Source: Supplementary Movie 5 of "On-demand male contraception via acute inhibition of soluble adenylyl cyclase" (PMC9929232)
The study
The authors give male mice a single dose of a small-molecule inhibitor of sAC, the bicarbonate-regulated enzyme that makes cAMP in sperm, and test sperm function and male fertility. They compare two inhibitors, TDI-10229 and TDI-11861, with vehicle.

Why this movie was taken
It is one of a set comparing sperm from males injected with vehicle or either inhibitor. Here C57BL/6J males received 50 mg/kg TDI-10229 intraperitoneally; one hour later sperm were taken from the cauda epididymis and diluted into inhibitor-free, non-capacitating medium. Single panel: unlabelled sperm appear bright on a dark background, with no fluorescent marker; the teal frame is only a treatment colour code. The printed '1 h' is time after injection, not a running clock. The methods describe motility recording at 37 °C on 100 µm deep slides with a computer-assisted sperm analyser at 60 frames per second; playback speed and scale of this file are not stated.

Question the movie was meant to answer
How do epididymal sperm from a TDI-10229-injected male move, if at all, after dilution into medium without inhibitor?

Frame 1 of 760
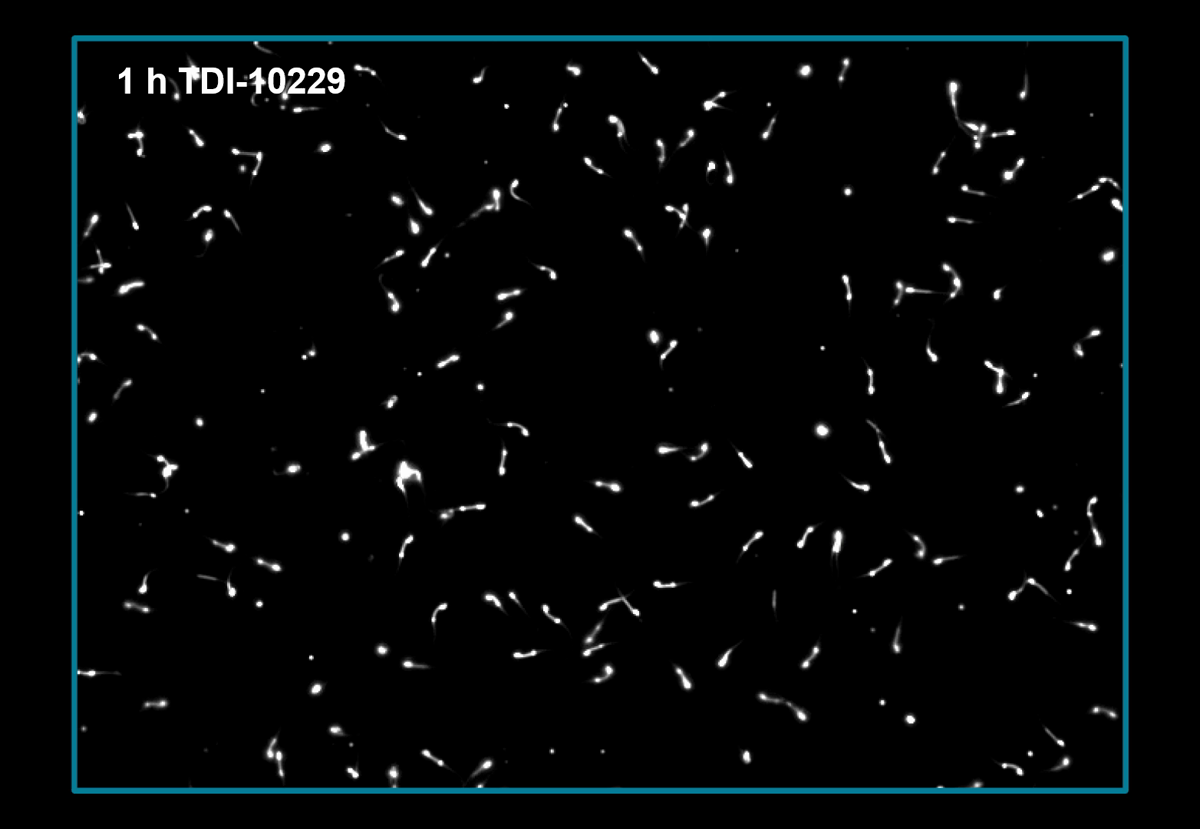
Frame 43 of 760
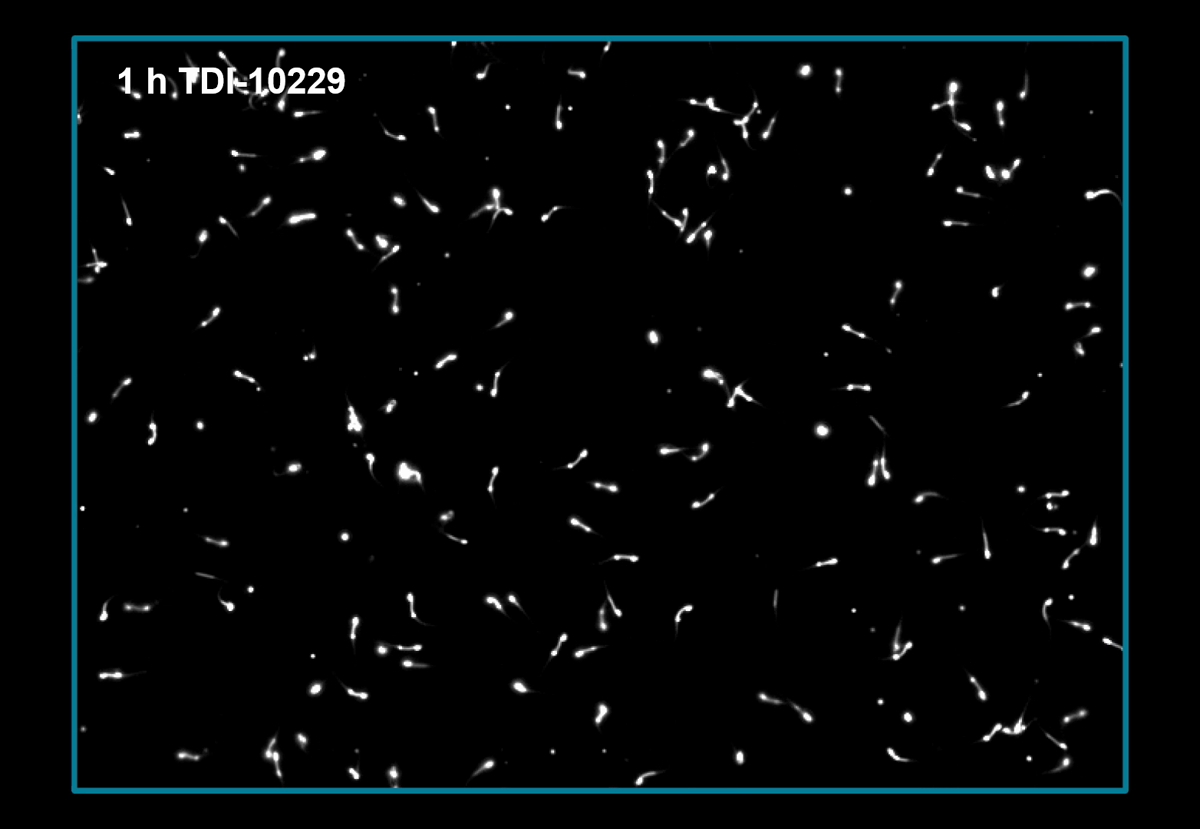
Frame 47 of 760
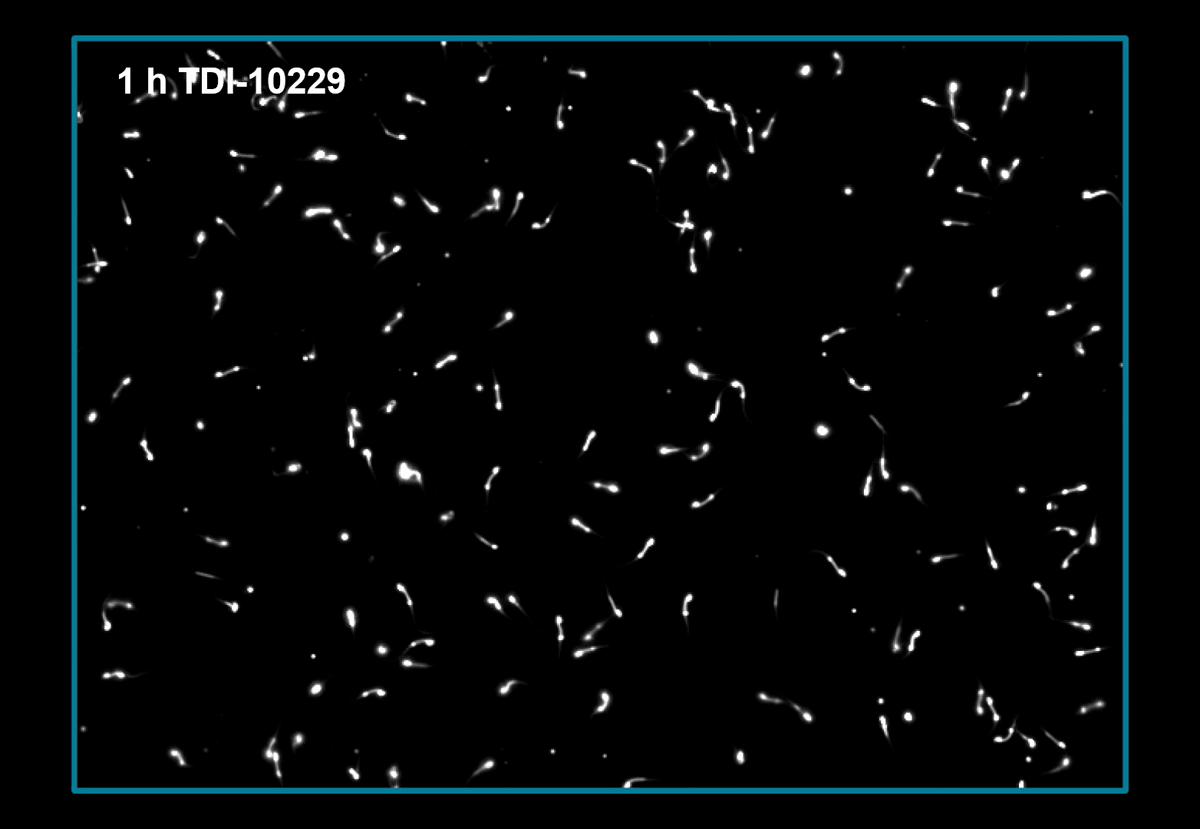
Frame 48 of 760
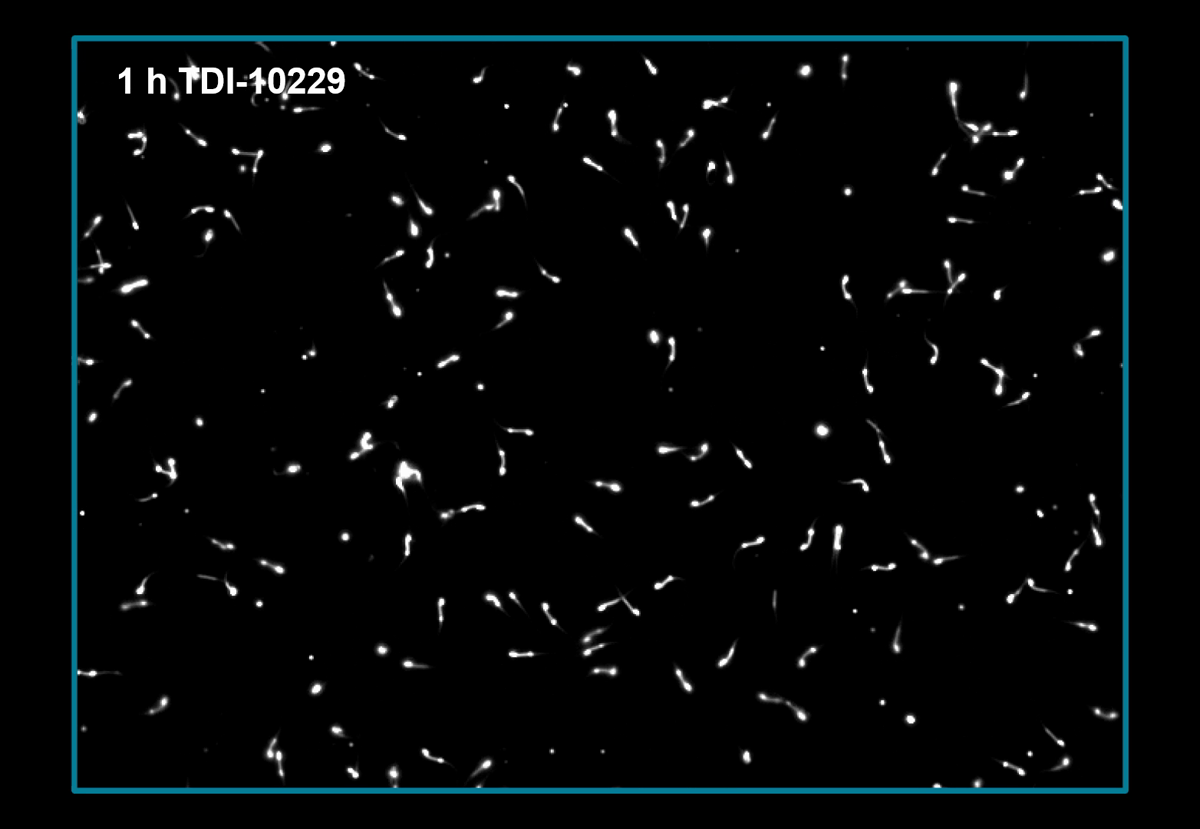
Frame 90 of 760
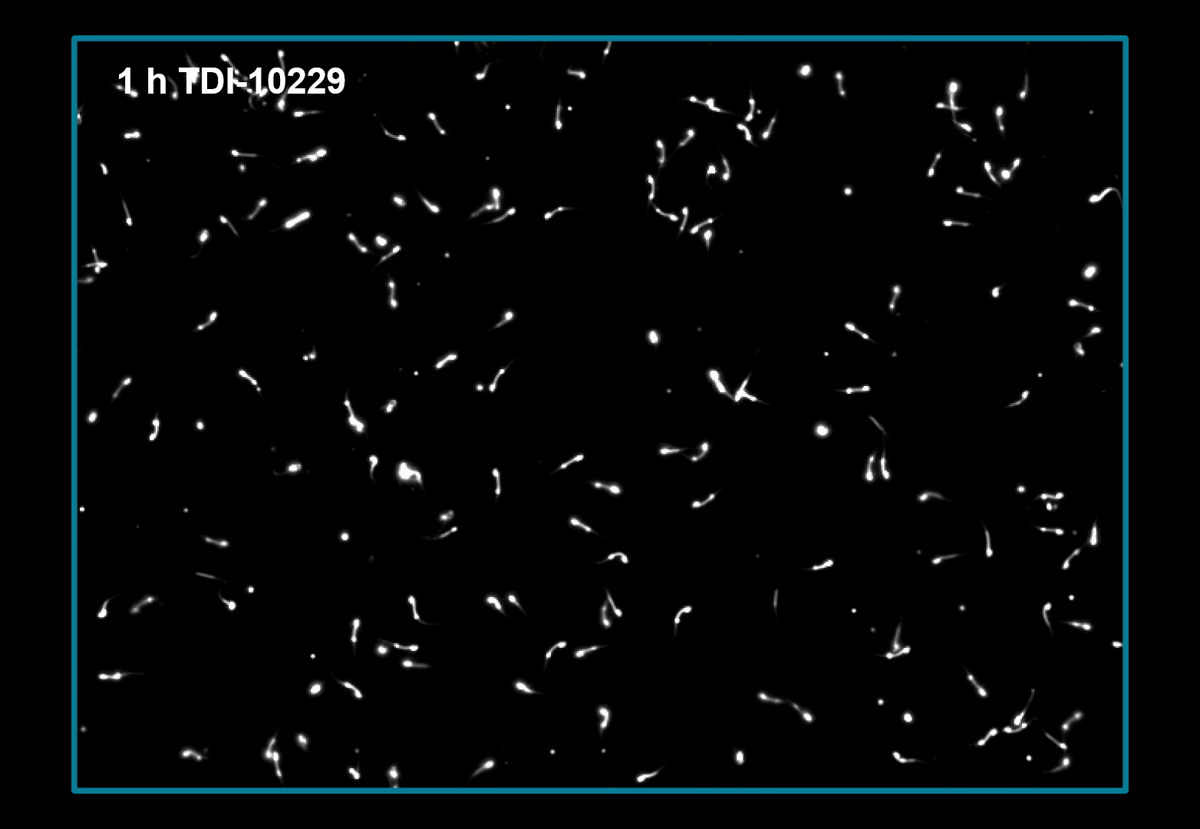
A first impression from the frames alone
The broadest, brightest swimmers take straight, long courses while many thinner swimmers circle. Seen: the rod-like swimmer on the left advances in almost evenly spaced steps along a nearly straight line through frames 1, 10, 19, 29, 38, 43 and 47, often with little midpiece bend. The broad swimmer right of centre does the same, rising past the static straight-and-curved pair. By eye each covers roughly seven to eight visible midpiece lengths, about twice the four-length swimmer I noted earlier. Both stay wider and brighter than their neighbours and look the same in later replays (frames 48-94, 95-136). The right-hand one shows two faint trailing lines at frames 48, 95 and 152. Inference: either each is two or more sperm aligned and swimming as one body, or each is a single sperm away from the glass, blurred by defocus or rolling, and straight because rolling averages out its asymmetric beat. The second reading would tie path type to height above the surface. The earlier notes treated both as ordinary single swimmers. Cooperative sperm groups are known in some other rodents, but nothing here proves a group.

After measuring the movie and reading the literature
Broad straight swimmers may be joined sperm pairs
Two unusually broad sperm in this clip do swim fast and straight, and one of the two looks like two mouse sperm joined at the head, as does one swimmer in the untreated control; but 16 of 37 thinner sperm swim just as straight.

The first reader picked out two broad, bright sperm that swim straight and far, and offered two explanations: joined sperm, or single rolling sperm above the focal plane. Several deciding tests are missing: heads cannot be counted, height cannot be measured, and no pair is seen to form or part.

Both objects are real. The left rod has 2.4 times typical brightness, a path straightness of 1.00 and a speed at the 89th percentile. The right object is about twice as bright, straight over a 14-frame segment, and at the 95th percentile. The replays cited as repetition are the same frames looped.

The wider claim fails. Sixteen of 37 thinner swimmers are also very straight, with the same mean width as those that are not, and neither width nor brightness predicts straightness, speed or turning. This meets the reader's own refutation condition. Rolling, well described in mouse sperm, may explain the thin straight swimmers; that is inference.

What are the broad ones? Two of the three units examined closely look like joined pairs. The right object trails two tails in four frames well apart in time. One swimmer in the vehicle movie, 2.34 times as bright and equally straight, repeatedly opens into a Y with one fused front, two rear blobs and two tails, then closes. Since that animal had no inhibitor, the drug is not needed for it; frequency was not compared.

The left rod is less certain. It forks in 0 of 24 frames, shows one faint tail, and its rear is as bright as its front, unlike most swimmers. Its edges are somewhat soft, as are the vehicle unit's, so defocus may add to their breadth. A folded sperm is possible, but does not readily explain the brightness. I give a pair 60% there and 85% for the right object.

That joining makes sperm faster is not shown. The two main-movie examples were picked for being straight and far-travelling. In the two large-panel movies only 3 of 5 bright tracks are fast, and in Movies 3 and 6 only 5 of 18 bright tracks reach their panel's median.

The source paper's motility text, Fig. 3 and Fig. S7 report percent motility and tracks, not pairs. Babcock and colleagues already described mouse sperm joined at the head and a trio with a straighter, faster course; two other mouse studies found groups slower or no faster. What remains is a further likely example, and a caution that joined sperm can be counted as one.

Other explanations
1) Single sperm away from the glass, blurred or rolling. FOR: rolling straightens mouse sperm paths (PMC4354980) and may explain the 16 thin straight swimmers; left rod and vehicle unit have softer edges. AGAINST: the right object's edges are ordinary (43rd-51st percentile); blur should spread light rather than double it (though clipping weakens this argument), and does not make two tails or an opening Y. About 10% for the right object, 20% for the left. 2) Left rod is a sperm folded at the midpiece end, swimming fold-first. FOR: normal length, one tail, bright rear, little bend. AGAINST: the dim principal piece should not add enough light for 2.4x. About 13%. 3) Left rod is a two-axoneme cell. FOR: never forks; nothing specific supports it. About 5%. 4) Chance crossing. AGAINST: stays together through the loop. About 2%. 5) Compression artefact. AGAINST: present in clean frames 1-47, with narrow neighbours in the same frames.

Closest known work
Nearest, opened: PMC4354980 (Babcock 2014): mouse sperm attached in duos and trios at the head; one non-rolling trio swam nearly linearly and progressed faster than singles (106 against about 55 um/s at similar path speed). Same: species, head attachment, straight progression. Differs: the faster group was a trio, the described duo was tethered; here free-swimming apparent pairs. Left as new: at most a further example in another medium and setting. Opened, contrary on speed: PMC1764683, house mouse groups of 3-30 slower than singles (112 against 149 um/s). PMC11584178, C57BL/6 sperm in the uterus, three linked groups, no faster or more linear. Abstracts only: PMC4123693 (Peromyscus aggregates straighter, not faster), PMC10164193 (human groups faster in viscous fluid), PMC7463926 (bovine head-to-head agglutination).

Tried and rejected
Width or brightness as a predictor of straightness, speed or turning: none in main or vehicle; the same measurement does pick out the rod, the vehicle unit and a large vehicle clump (9x brightness, 32nd percentile speed). The clean-track filter removes collisions and also removed the right object, so it was assessed separately. Edge sharpness: right object ordinary; left rod and vehicle unit softer, which goes partly against my reading. Polarity: 92% of main tracks and all vehicle tracks lead with the brighter end; the rod does not, but the vehicle unit (+0.05) is close, so it does not prove a hairpin. Bright objects in Movies 3 and 6: mostly not fast; small upscaled panels, short loops, collisions and duplicate listings make identity uncertain. Absolute speeds not given: scale and playback rate are not established.

